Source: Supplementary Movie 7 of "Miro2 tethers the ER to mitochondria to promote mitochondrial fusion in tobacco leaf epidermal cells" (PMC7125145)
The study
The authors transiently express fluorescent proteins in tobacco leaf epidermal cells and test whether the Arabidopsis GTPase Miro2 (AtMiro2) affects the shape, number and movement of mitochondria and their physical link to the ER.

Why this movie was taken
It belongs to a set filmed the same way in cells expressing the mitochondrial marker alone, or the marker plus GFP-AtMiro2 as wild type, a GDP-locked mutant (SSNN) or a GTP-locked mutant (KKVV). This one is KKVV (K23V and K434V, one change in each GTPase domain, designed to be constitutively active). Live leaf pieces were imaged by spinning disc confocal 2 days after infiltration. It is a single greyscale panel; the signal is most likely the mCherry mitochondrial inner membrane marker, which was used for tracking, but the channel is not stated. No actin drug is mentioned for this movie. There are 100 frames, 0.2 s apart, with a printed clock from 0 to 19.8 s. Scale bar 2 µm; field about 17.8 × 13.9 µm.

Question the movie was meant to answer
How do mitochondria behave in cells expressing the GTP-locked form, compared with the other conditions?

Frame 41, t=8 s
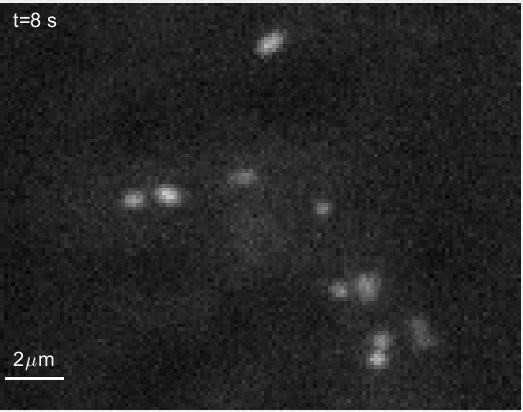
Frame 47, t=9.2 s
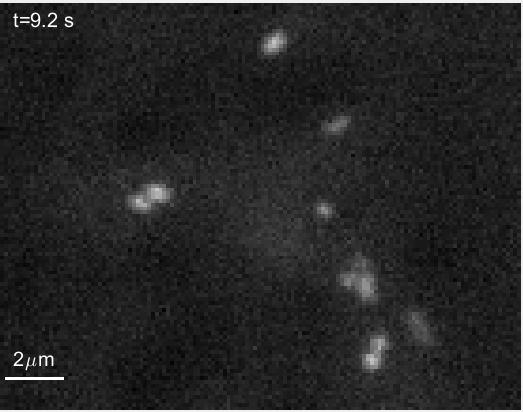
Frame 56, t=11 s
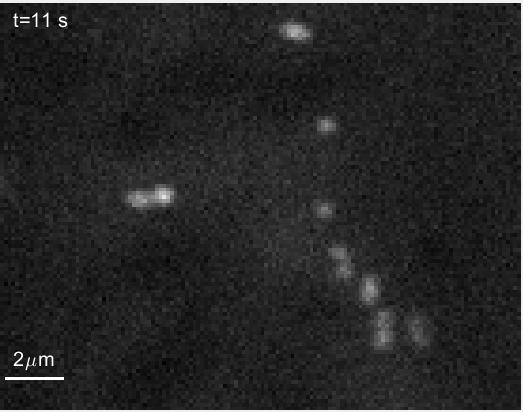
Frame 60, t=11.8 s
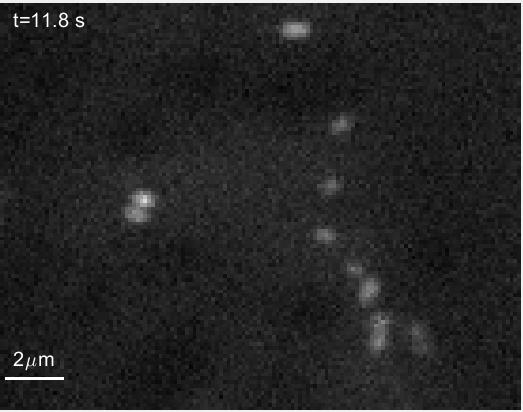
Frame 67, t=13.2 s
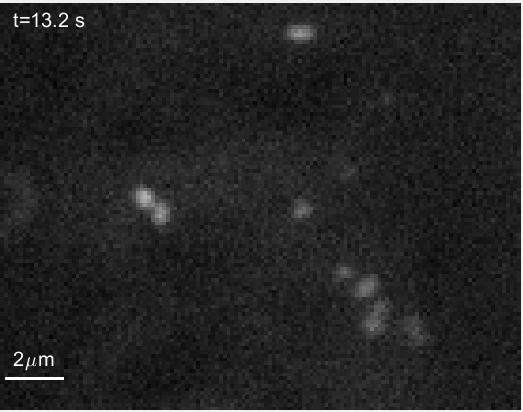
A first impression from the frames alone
Two mitochondria follow nearly the same bent route about 8-10 s apart and at different speeds, suggesting a lasting transport track. The fast mitochondrion (7.2-9 s) leaves the far-side pair, passes above the solitary mitochondrion and bends toward the upper rod. At 16-18.6 s the far-side leader passes through almost the same positions. A very faint smudge at about 19.2 s lies further on, past the bend, if it is the same organelle. The first traveller averages about 4-5 µm/s; the second moves in bursts near 1.5-3 µm/s with a pause of about 1 s. The notes treat these runs separately. A route reused after this delay suits a persistent actin bundle or cytoplasmic strand. The different speeds would then reflect motor engagement or holding of each organelle more than the track itself. Actin is unlabelled, so the track is inferred.

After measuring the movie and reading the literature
Two mitochondria run near-parallel routes seconds apart
In one tobacco leaf cell, two mitochondria travelled the same way about 8-10 seconds apart at different speeds, but their paths lay side by side and separated at the bend; reuse of routes, ordinary in plant cells, also occurs in two of the paper's other movies.

What counts against the claim comes first. This is one pair of runs in one cell. Randomly rotating the second path brings it as close to the first in 7% of cases, or 22% if only forward directions are allowed, so coincidence is not excluded. Actin is unlabelled, and the tests of actin or motors cannot be run on these files.

The two runs themselves are real. A mitochondrion appears left of the bright pair at frame 36, slides past both members and emerges ahead at frame 40. It overtook the pair; it did not leave it, as the first reader thought. It crosses the field at 4.1 µm/s, turning from a heading of 8° to 39°. Eight to ten seconds later the pair's leader goes the same way, crawling at 0.65 and then running at 1.68 µm/s.

They do not share one fixed bent line. On the first stretch they are 0.2-0.35 µm apart, with the second always on the same side, well beyond the localisation error. The gap opens to 0.65 µm where the first path bends, and the second has not made that bend when it fades. Weak spots in frames 96-98 suggest a later turn farther right. Sliding the first path 0.6 µm sideways superimposes the two, and a nearby mitochondrion moved rightward over the same time while the background stayed still. But on the secure points alone 7 of 74 unrelated curves fit as well; only with the three weak spots does this drop to 1 of 74. A bundle carried sideways is a hint, no more.

Other movies give the context. Counting each later run once, 17 of 29 in the SSNN movie (9.6 expected) and 5 of 15 in the marker-only movie (2.1 expected) retrace an earlier route after at least 2 s; the wild-type movie offers one run and no test. Track fragments and streaming clusters make these figures optimistic. Route reuse is therefore not confined to KKVV; nothing here compares its frequency between conditions.

The source paper gives speeds and no trajectories. Root-hair work with labelled actin already shows two mitochondria on one cable, with fast motion on prominent tracks and halting motion on fine ones, and several turning along curved bundles. Different filaments would thus explain different speeds as well as motor engagement or holding would.

Verdict: probably successive traffic in one corridor (about 75%). The common track and the inference from speed are unproven. Labelling actin while tracking would settle it.

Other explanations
Exclusive outcomes: corridor (75%, includes 2), fixed bundle (10%), coincidence (15%).
1. One fixed filament bundle used by both: about 10%. For: overlap over the first 1.6-2.3 µm. Against: one-sided offset far above fit error, 0.65 µm near the bend. A thick bundle could absorb the early offset but not easily the end.
2. One bundle that moved sideways between the runs: about 15%, within the 75%. For: shifting F by 18,4 px (0.6 µm) cuts mean separation from 0.38 to 0.06 µm with the smudges included; a nearby rod moved about +25,-10 px with no background shift; of 74 foreign curves (37 runs and their mirror images) rotated and shifted the same way, 1 fits as well as F with smudges. Against: using only the secure points of L, 7 of 74 foreign curves fit as well, so the support leans on three weak spots; the best shift is unstable (25,3 px for L alone and 13,6 px with smudges on a coarser grid); the rod moved up while the fitted shift is slightly down.
3. Unrelated paths coinciding in a confined area: about 15%. For: p = 0.07-0.22. Against: weak; general reuse in S4 and S6.
4. Stage drift or repeated frames: excluded as far as measured.

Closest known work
NEAREST: PMC2694364 (opened, passages). Arabidopsis root hairs with actin and mitochondria labelled: mitochondria follow trajectories set by actin filaments, two are shown on one actin cable (Fig 6 caption), fast continuous motion on prominent tracks, slower motion with frequent pauses on fine filaments. Same: several mitochondria on actin routes at different speeds. Differs: root hair, actin visible, and speed tied to different filaments, an alternative to the reader's reading. LEFT AS NEW: only this instance in a KKVV tobacco cell, and an untested hint that a route moved sideways.
PMC3953408 (opened): mitochondria turn along labelled curved F-actin bundles in root hairs; bundles change position over seconds. Same: bent tracks used by several mitochondria. Differs: species, cell type, labelled actin.
PMC13680970 (opened, passages): mitochondrial tracks in N. benthamiana leaf epidermis; no passage on delayed reuse found.
PMC13012880 (opened, keyword search without a match). PMC7935954 (not opened, abstract).

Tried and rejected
One fixed bent path: not supported, 0.65 µm divergence. 'Fast mitochondrion leaves the pair': rejected, it comes from the left and overtakes. Solitary mitochondrion as a third user: rejected, 1.0-1.95 µm from F's path in frames 58-68. Stage drift: rejected; the raw-frame phase correlation in a check was unreliable. First reuse count (54 pairs against 13.3 in S6, 6 against 2.9 in S4, full-rotation null) counted pairs repeatedly and used an easy null; replaced by the per-run cone test, where the S6 excess falls to 1.8-fold. The main movie's 2 automatic pairs include F retracing itself. Sideways-shift test with secure points only: 7 of 74 foreign curves do as well. Placebo windows containing bright organelles in a check were ignored.

